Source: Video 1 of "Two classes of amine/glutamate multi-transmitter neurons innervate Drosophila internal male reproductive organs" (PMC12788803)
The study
The authors map the neurons innervating the seminal vesicles, accessory glands and ejaculatory duct, their transmitters and receptors, and silence subsets of them to test their role in male fertility.

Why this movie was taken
It is the control (ProtB-GFP/+, no neurons silenced) for comparison with males in which a subset of neurons was silenced. A male was placed with virgin females, separated 10 min after mating began and dissected immediately; the isolated reproductive system was filmed on a stereo fluorescence microscope. Green is Protamine-GFP, which labels sperm nuclei; there is no second marker. Single panel, no organ labels in the frames. The full system consists of paired testes, seminal vesicles and accessory glands, plus one ejaculatory duct and one ejaculatory bulb. The printed clock runs from 0 to 20.37 s over 225 frames (about 0.09 s apart). Scale bar 75 µm.

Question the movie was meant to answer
Where in the dissected male tract are labelled sperm found when mating is interrupted, and does anything move during the recording?

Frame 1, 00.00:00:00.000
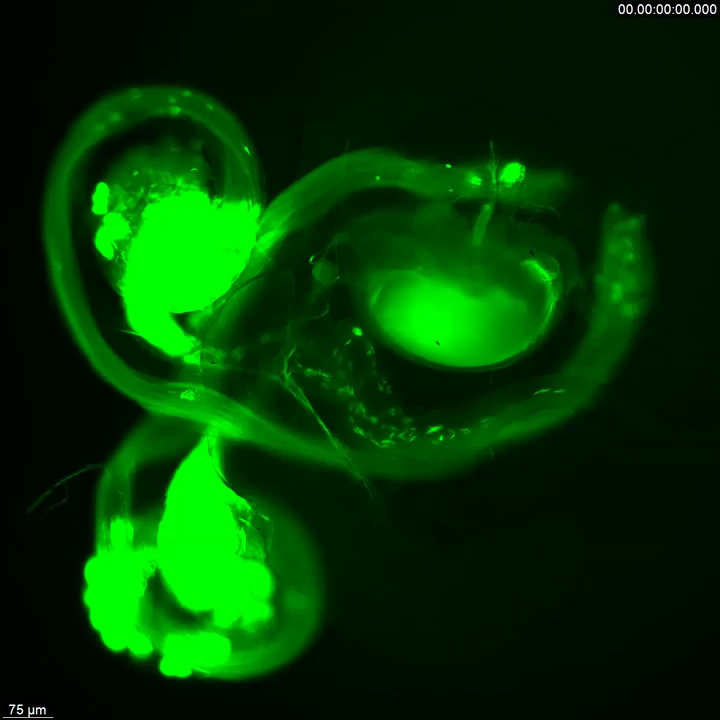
This is the sperm-delivery tract of a control male, removed 10 min into mating. Sperm transfer in *D. melanogaster* is known to begin about 7 min into mating and to be done by about 10 min (PMC10834028), so this male was probably caught late in transfer. Sperm mature in the coiled testes and are stored in the paired seminal vesicles. At ejaculation, muscle contraction moves them into the ejaculatory duct, where they join accessory gland secretions, and the duct and bulb drive the mixture into the female. With all neurons unsilenced, the movie gives the baseline for where sperm lie and whether sperm or organ walls still move.

The two seminal vesicles still hold dense sperm stores: both tapered masses are packed with Protamine-GFP, though saturation hides how much has been released. Lobed clusters beside them are probably bundled sperm heads at the testis bases. The long dim tubes are probably testes and accessory glands, whose boundaries are hard to assign.

Short, needle-like signals, about the length of single sperm nuclei, line a curved path through the faint central region, probably the ejaculatory duct. Sperm therefore seem to have left the vesicles and entered the duct, sparsely enough to be resolved. The rounded organ beside it is probably the ejaculatory bulb; its smooth glow shows no individual nuclei and probably comes from a bulb protein, PEB-me, known to autofluoresce (PMC10834028). One frame cannot show whether anything is moving.

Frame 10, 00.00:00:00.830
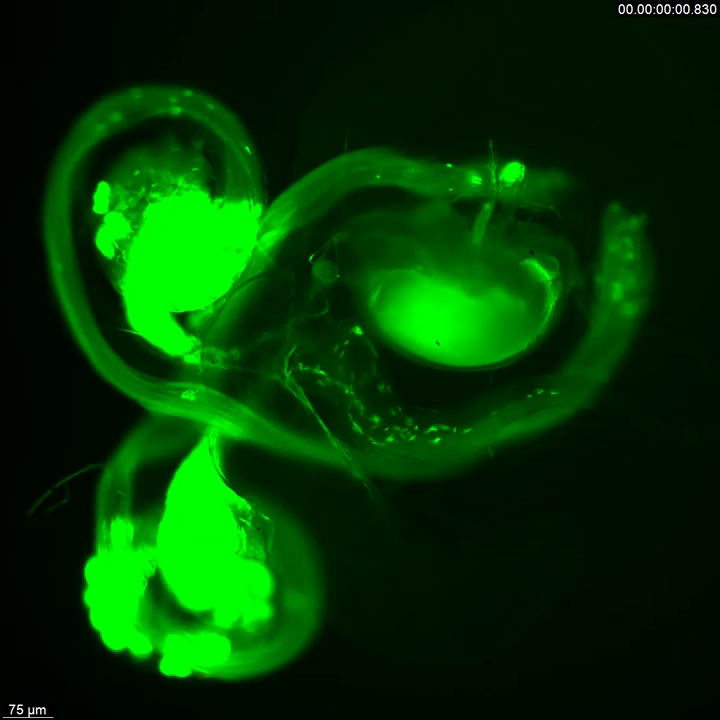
Sperm in the probable ejaculatory duct are moving, while the storage organs around them barely change. In under a second, the needle-like Protamine-GFP nuclei have changed spacing and angle along the same curved path. Some near the vesicle end now line up as a more continuous chain, and those at the far bend are regrouped. The small group beyond the bend slips back toward it by about 10 µm. The path itself holds its place, so the sperm are shifting within the lumen rather than being carried by drift of the whole tissue.

Uneven rearrangement of neighbouring nuclei fits beating of their long, unlabelled tails. In other work, fly sperm heads hardly move in the packed vesicles but swim swiftly once in the ejaculatory duct (PMC10786823). Fluid pushed by contraction of the duct's muscular wall could also do it, and the wall is too faint to rule this out. Nuclei in the crowded stretches cannot be matched securely, so net transport toward the bulb is not shown.

Both vesicles remain full without a visible squeeze; the upper one shifts only very slightly. The probable bulb keeps its shape.

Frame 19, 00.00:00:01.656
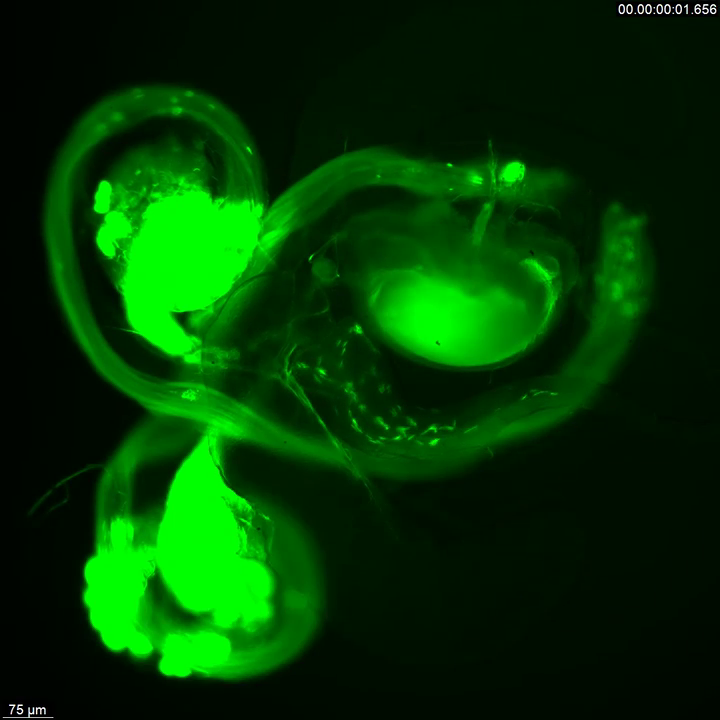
Sperm in the probable ejaculatory duct keep reshuffling, with no sign that the group is being carried onward. The chain of Protamine-GFP nuclei near the vesicle end has broken into short clusters separated by gaps, so that alignment was transient. At the far bend, nuclei have changed angle and spacing again, and a small group farther along, overlying the dim tube, has drawn into a nearly continuous line. The occupied stretch of the path has not visibly advanced.

Repeated local regrouping without bulk displacement fits sperm being jostled by beating tails, their own or their neighbours', better than a steady stream of fluid. Small back-and-forth duct contractions remain possible. The image refreshes only about every 0.28 s, too slowly to resolve tail beats, and crowding hides most individual paths, although one faint nucleus between the bend and the far group can be followed outward at about 10 µm/s.

The upper vesicle shifts slightly without narrowing, more like a passive tug or weak wall activity than expulsion. The lower vesicle and probable bulb hold their shape, so no emptying is visible.

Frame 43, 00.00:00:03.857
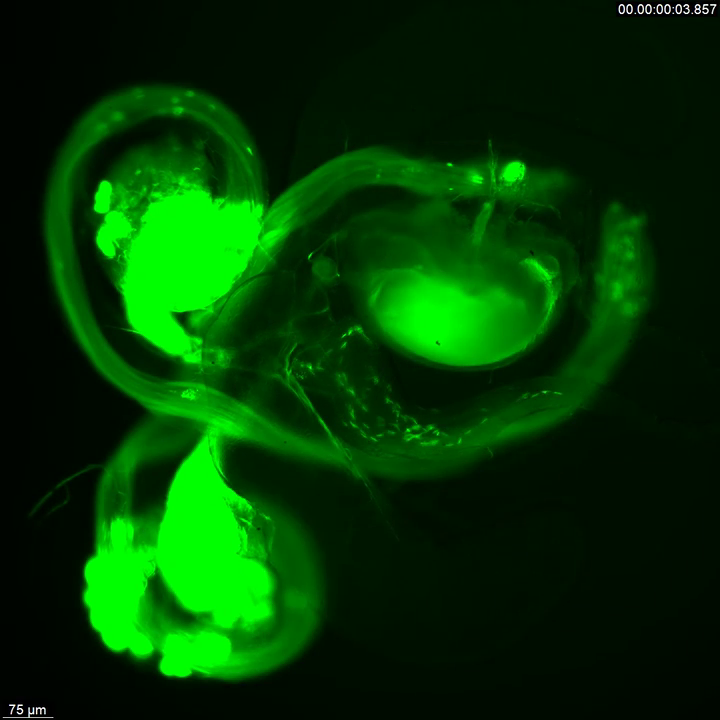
Sperm in the probable ejaculatory duct stay active for another two seconds, still mixing locally without clear onward transport. Protamine-GFP nuclei that lay in scattered clumps now trace two loose rows between the vesicle end and the bend, leaving a darker middle. This suggests a lumen tens of micrometres wide, with sperm spread across it rather than in single file. At the bend they have regrouped into a tighter patch of short, differently angled needles. The small group beyond has broken from a line into separate points, but the occupied stretch has hardly lengthened.

Nearby nuclei reorient differently and step by step, which again favours beating tails, although wall contractions could stir the fluid too.

The lower vesicle's tapered end draws in very slightly until about 2.2 s, while its opposite pole bulges, and then begins to fill out again. This looks like a weak local wall contraction shifting the store within the vesicle, though a passive tug is possible. At the upper vesicle's outlet, the patchy signal has become slightly more compact and brighter, possibly through weak muscle contraction or a small focus change. No sperm stream leaves either vesicle and the probable bulb keeps its shape, so local sperm movement continues without visible ejaculation.

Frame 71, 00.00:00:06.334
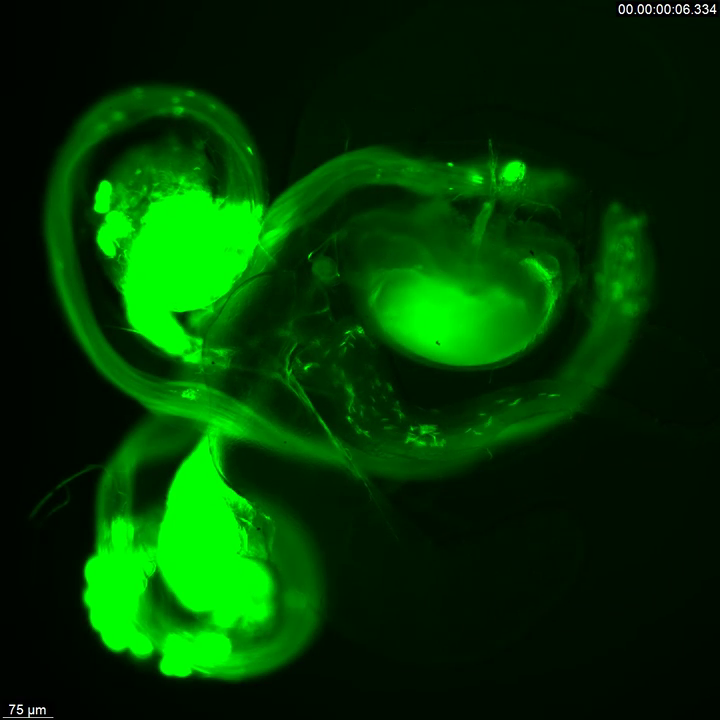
Sperm in the stretch beyond the bend pass one another in opposite directions, the first clear sign here that they move under their own power. Between about 4.4 and 6 s, one Protamine-GFP nucleus leaves the distal group and heads back toward the bend at 15-20 µm/s, while another travels outward at a similar speed; they draw level about 10 µm apart. From 5.2 s a third leaves the bend patch and runs some 60 µm outward at about 45 µm/s. A single current could not carry them both ways, although opposed flows in different layers of the lumen are not excluded. The gap beyond the bend therefore fills from both sides. The farthest nuclei have not advanced.

At the bend, the remaining nuclei have drawn into a compact patch of differently angled needles. The two loose rows nearer the vesicles persist even as their members reorient, so sperm probably follow the lumen's edges. *Drosophila* sperm tails are known to be nearly 2 mm long (PMC4022466), longer than this whole field. Each head is therefore probably pushed or pulled by a tail lying among many others, which could explain the clumping where sperm are crowded.

The slight compaction at the upper vesicle's outlet has loosened into streaks, so it was not the start of emptying. The upper vesicle and probable bulb keep their shape.

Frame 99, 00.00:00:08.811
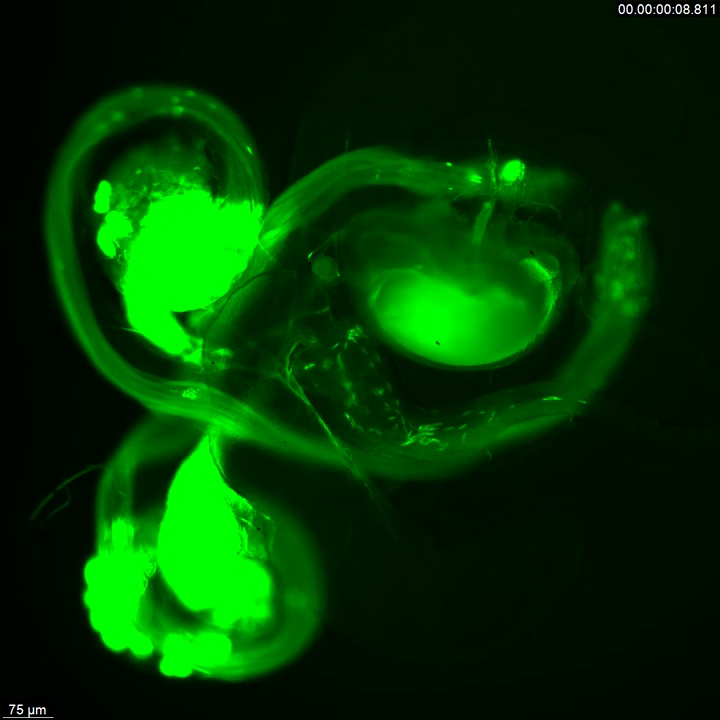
The leading sperm now swims out along the probable ejaculatory duct, extending the occupied stretch. From about 7.4 s, one Protamine-GFP nucleus separates from the distal group and advances steadily at roughly 23 µm/s, lying lengthwise in the path, so that it now sits about 40 µm past the limit of 6.3 s. Other nuclei follow outward from the gap behind it, while the sperm seen turning back earlier continues toward the bend. This mixed traffic argues against one push from the duct wall and fits sperm swimming, or being towed by their tails. A tail could well lead: fly sperm are known to travel tail-first in the female tract (PMC3098850).

The compact bend patch has loosened into longer-looking needles, several now lying along the path, as expected if tails are drawing heads onward. Nearer the vesicles, the two rows persist, and the few nuclei that had strayed between them at about 6.6 s leave the middle almost empty.

Both vesicles and the probable bulb keep their shape, so this spread needs no visible vesicle emptying and redistributes sperm already in the duct.

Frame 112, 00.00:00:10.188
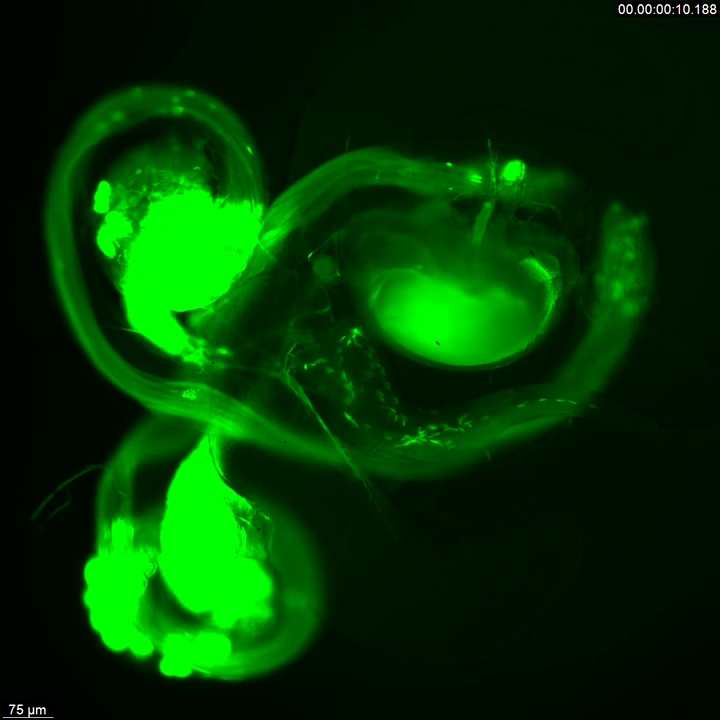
Sperm in the outer part of the probable ejaculatory duct string out further, and then the leader stops. The leading Protamine-GFP nucleus gains another 20 µm or so by about 9.9 s, still at some 20 µm/s, and slips back several micrometres by 10.2 s. Those behind it form a near single-file row of short dashes, and the bend patch also stretches along the path. Heads aligned with the lumen fit sperm swimming or being towed by tails in a narrow space.

Upstream, the two rows are sharp around a nearly empty middle. Sperm here still reorient without clear net travel.

From about 9.1 s, the lower vesicle's wall changes shape by a few micrometres, moving in at one place and out at another, perhaps a weak local contraction. In the last image refresh, tissue between the vesicles begins to move too: the dark border of the faint organ beside the upper vesicle blurs and shifts, and the fine strand near the duct is displaced. This is quicker than anything else since the first two seconds and looks like the start of a muscle contraction. No sperm stream emerges from either vesicle, and the probable bulb keeps its shape.

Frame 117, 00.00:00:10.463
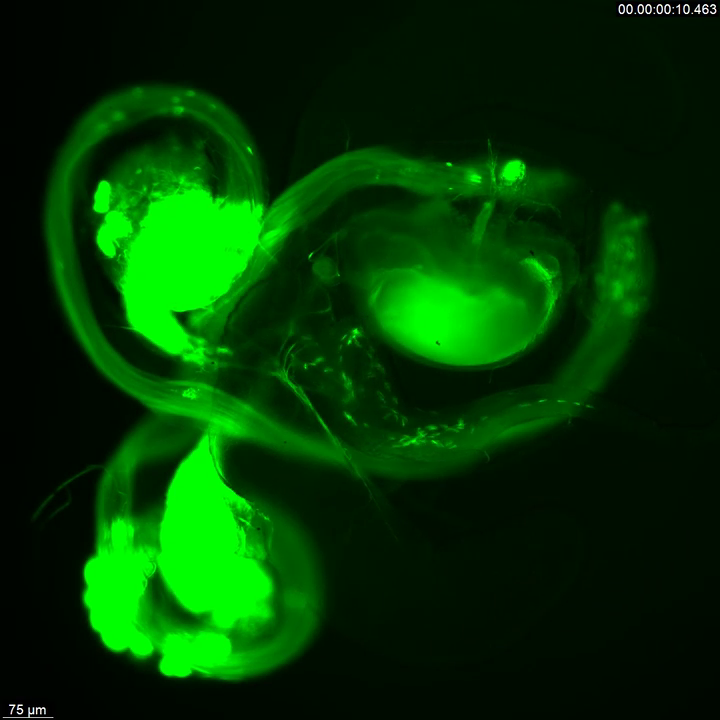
The movement between the two vesicles quickly strengthens and spreads, and looks like muscle contraction. Within one image refresh, about 0.28 s, the faint organ beside the upper vesicle gains a sharp edge with a dark gap next to it, in place of the border that had blurred just before. A dim band also becomes clearer below that vesicle's outlet, the dim tube crossing toward the lower vesicle shifts slightly, and the fine strand near the duct moves by a few micrometres as its filaments spread into loops. The vesicles move by no more than a few micrometres at their edges and the probable bulb stays put, so neither whole-tissue drift nor a general focus change explains this well.

The moving tissue is probably an accessory gland base or the upper ejaculatory duct, both known to have muscular walls. In calcium recordings from the same study, spontaneous peristaltic waves of the duct start at the vesicle-duct junction, so this could be such a wave beginning. The strand, perhaps trachea or nerve, may simply be tugged along.

Sperm nuclei upstream only reorient slightly, the far row draws back by several micrometres, and no sperm stream leaves either vesicle. This movement therefore has not visibly transported sperm so far, and one step cannot show whether it will relax or repeat.

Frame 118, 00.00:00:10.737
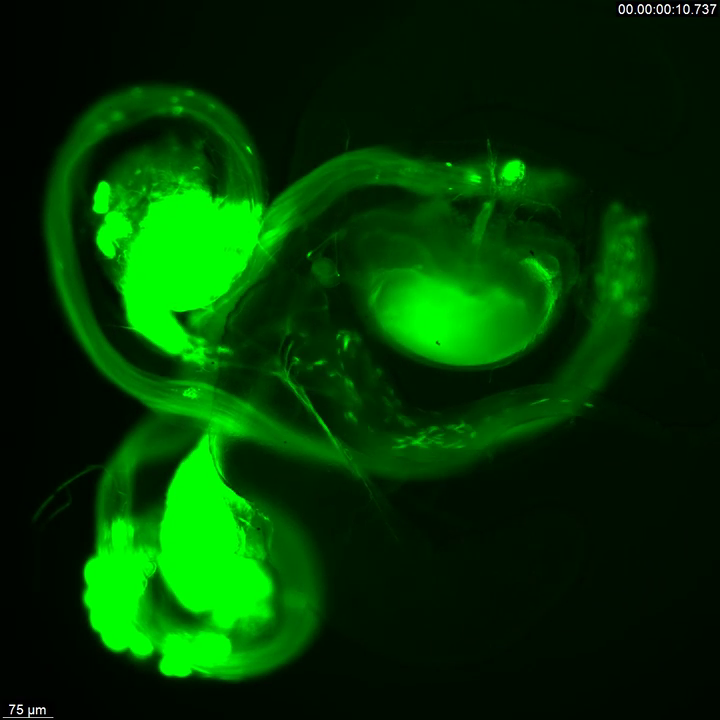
The muscular movement that began between the vesicles now reaches the upper ejaculatory duct, and it has not visibly relaxed. Within 0.28 s, the duct segment near the vesicles loses its two crisp rows: the Protamine-GFP nuclei become broader, softer streaks, and the uppermost group shifts roughly 10-15 µm toward the vesicles. The nearby strand's main stem and the small round body stay sharp and shift by only a few micrometres, so this segment probably moved in depth or quickly, as a contracting wall would make it do. Its delay of about half a second behind the tissue at the junction fits a contraction wave running down the duct, although a pull from neighbouring tissue could also arrive late. The edge and dark gap beside the upper vesicle persist, while the strand's loops draw closer together.

At the bend, nuclei spread into a looser patch of needles lying more along the path, perhaps 15-20 µm farther distally. A pressure pulse from the duct could do this, though swimming could too. The far row breaks into fewer dashes without advancing its limit, and neither vesicle empties. Local stirring therefore fits better than effective propulsion so far.

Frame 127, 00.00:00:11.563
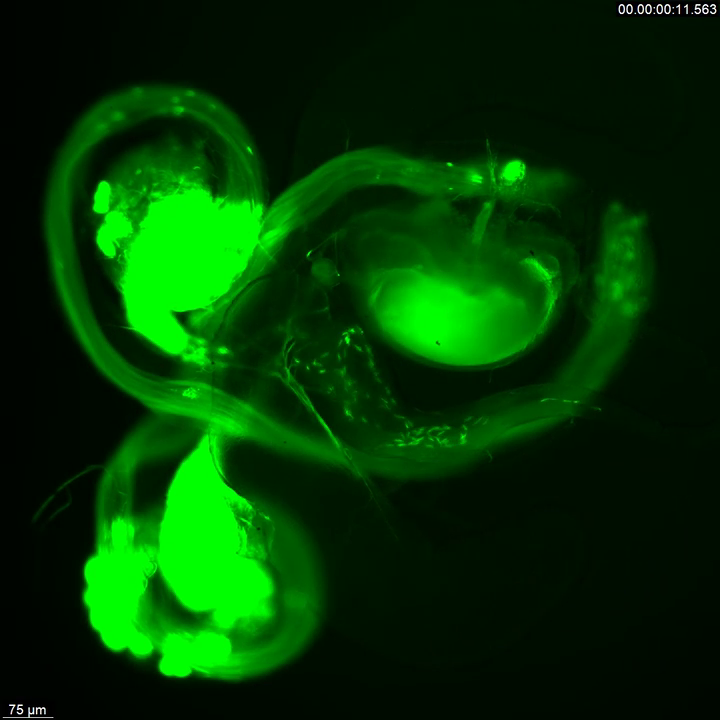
The upper ejaculatory duct appears to relax, completing what looks like one brief, twitch-like contraction. The segment near the vesicles still looks soft at 11.013 s, but by 11.288 s its sperm are sharpening, and now the Protamine-GFP nuclei again form two crisp rows around a darker middle. The dark gap beside the upper vesicle has closed to a thin line, and the nearby strand has opened again. The disturbance therefore lasted roughly 0.5-1 s, which fits muscle better than beating tails, although a passive tug from neighbouring tissue is still possible.

The uppermost sperm have not returned to their earlier place and now cap the two rows, so the twitch rearranged them. At the bend, the patch draws back by about 10 µm and shortens into differently angled needles, suggesting that much of its distal spread was elastic sloshing. The far row gains roughly 10 µm, perhaps by swimming. Both vesicles stay full, so this single twitch expelled no visible sperm.

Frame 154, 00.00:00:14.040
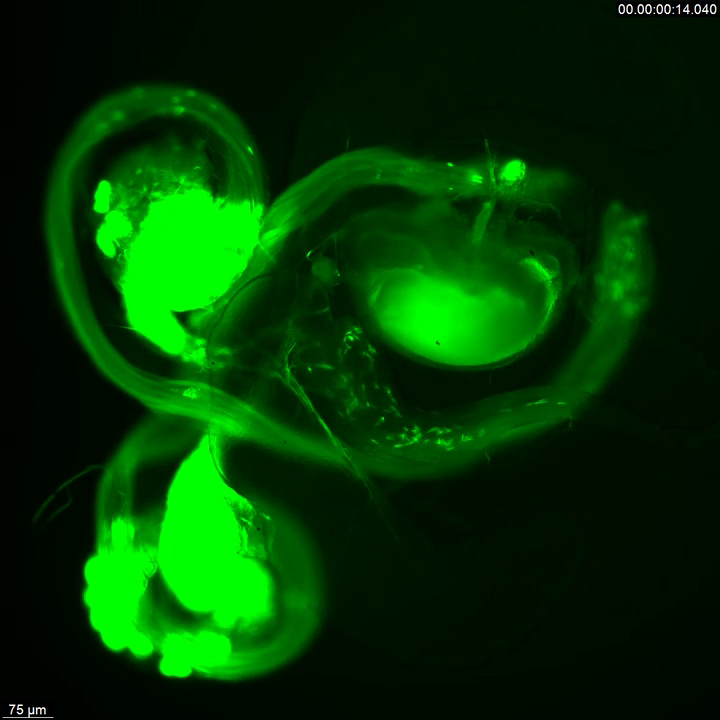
Sperm in the outer part of the probable ejaculatory duct slip back toward the bend, so the forward spread noted earlier was reversible and not lasting transport. The limit of the Protamine-GFP nuclei withdraws by roughly 60 µm, more than half of it in the first 0.6 s, when the leading nucleus fades and rejoins those behind; the rest of the row then moves back together at about 10 µm/s. Loss of the leader from focus could add to the first step. Slow reflux in a relaxing duct could draw the row back together, but swimming also fits, since fly sperm are known to move either head-first or tail-first. The bend patch meanwhile loosens at both ends, which a single uniform current would not explain.

Nearer the vesicles, the two rows blur from about 12.7 s and nuclei reappear in the middle. The faint organ beside the upper vesicle again shows a clearer edge, and the strand's loops draw closer together. This may be a second, weaker contraction, but no equally abrupt jolt is seen. Both vesicles stay full and the probable bulb keeps its shape, so movement continues without visible emptying.

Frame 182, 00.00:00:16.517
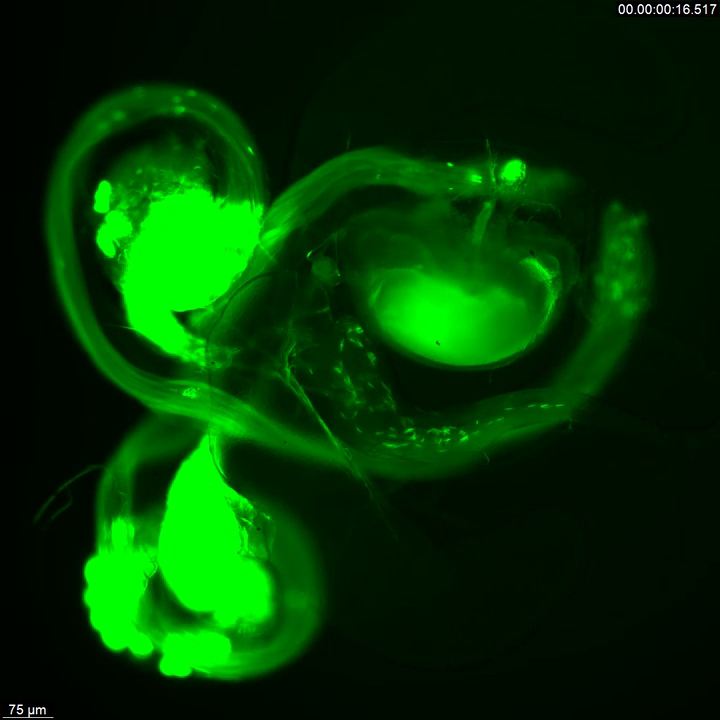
Sperm again pass one another in the stretch beyond the bend, refilling it from both sides. From about 15.1 s, one Protamine-GFP nucleus leaves the distal row and moves back toward the bend at roughly 25 µm/s, crossing two that creep outward at about 10 µm/s alongside it; another then follows it inward. The far limit moves out by about 10 µm at 15.7 s and is back where it was by 16.5 s, so this is exchange and not delivery. Opposite movement side by side favours swimming over one slow push from the duct wall, and in other work control sperm swim in this duct while mutants with weakly beating tails stay put (PMC10786823). The bend patch keeps its place and its nuclei continue to reorient.

Nearer the vesicles, the two rows persist, nuclei thin out on the side next to the strand, and the uppermost cluster spreads along the path, without an abrupt jolt. At the upper vesicle's outlet, the compact signal loosens into streaks, as it did around 6 s. This repeat hints at slow tightening and relaxation of outlet muscle, although focus could contribute. No sperm stream follows, and both vesicles and the probable bulb keep their shape.

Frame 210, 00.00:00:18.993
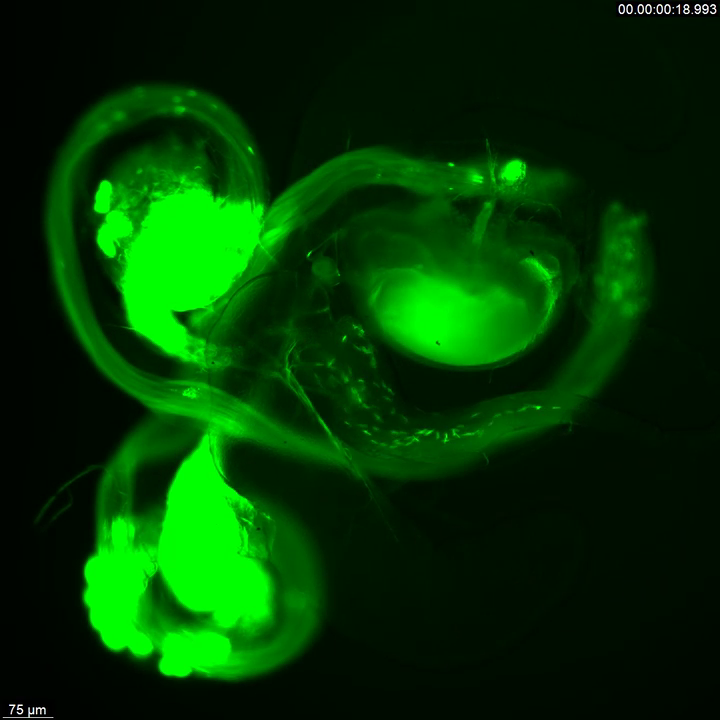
Sperm in the upper part of the probable ejaculatory duct spread sideways, returning to the side next to the strand without being delivered onward. From about 17.3 s, Protamine-GFP nuclei leave the row nearer the strand; some scatter up to 40 µm toward it and others into the middle, while the opposite row largely keeps its outer limit. Sperm already lay beside the strand in the opening frames and had thinned out there by 16.5 s, so they are re-entering open lumen. The inner row therefore probably did not mark a fixed lumen edge, as I suggested earlier.

This takes over a second, slower than the twitch near 10.5 s. It fits sperm swimming into space already there, and the strand stays still, which also argues against a moving wall unless it lies at another depth. Nuclei entering focus could add to the effect.

At the bend, the patch thins into a band reaching about 25 µm back upstream, while the row beyond it becomes more continuous without advancing its far limit. Spreading both ways argues against one-way flow. The vesicles and probable bulb keep their shape, and no sperm stream emerges.

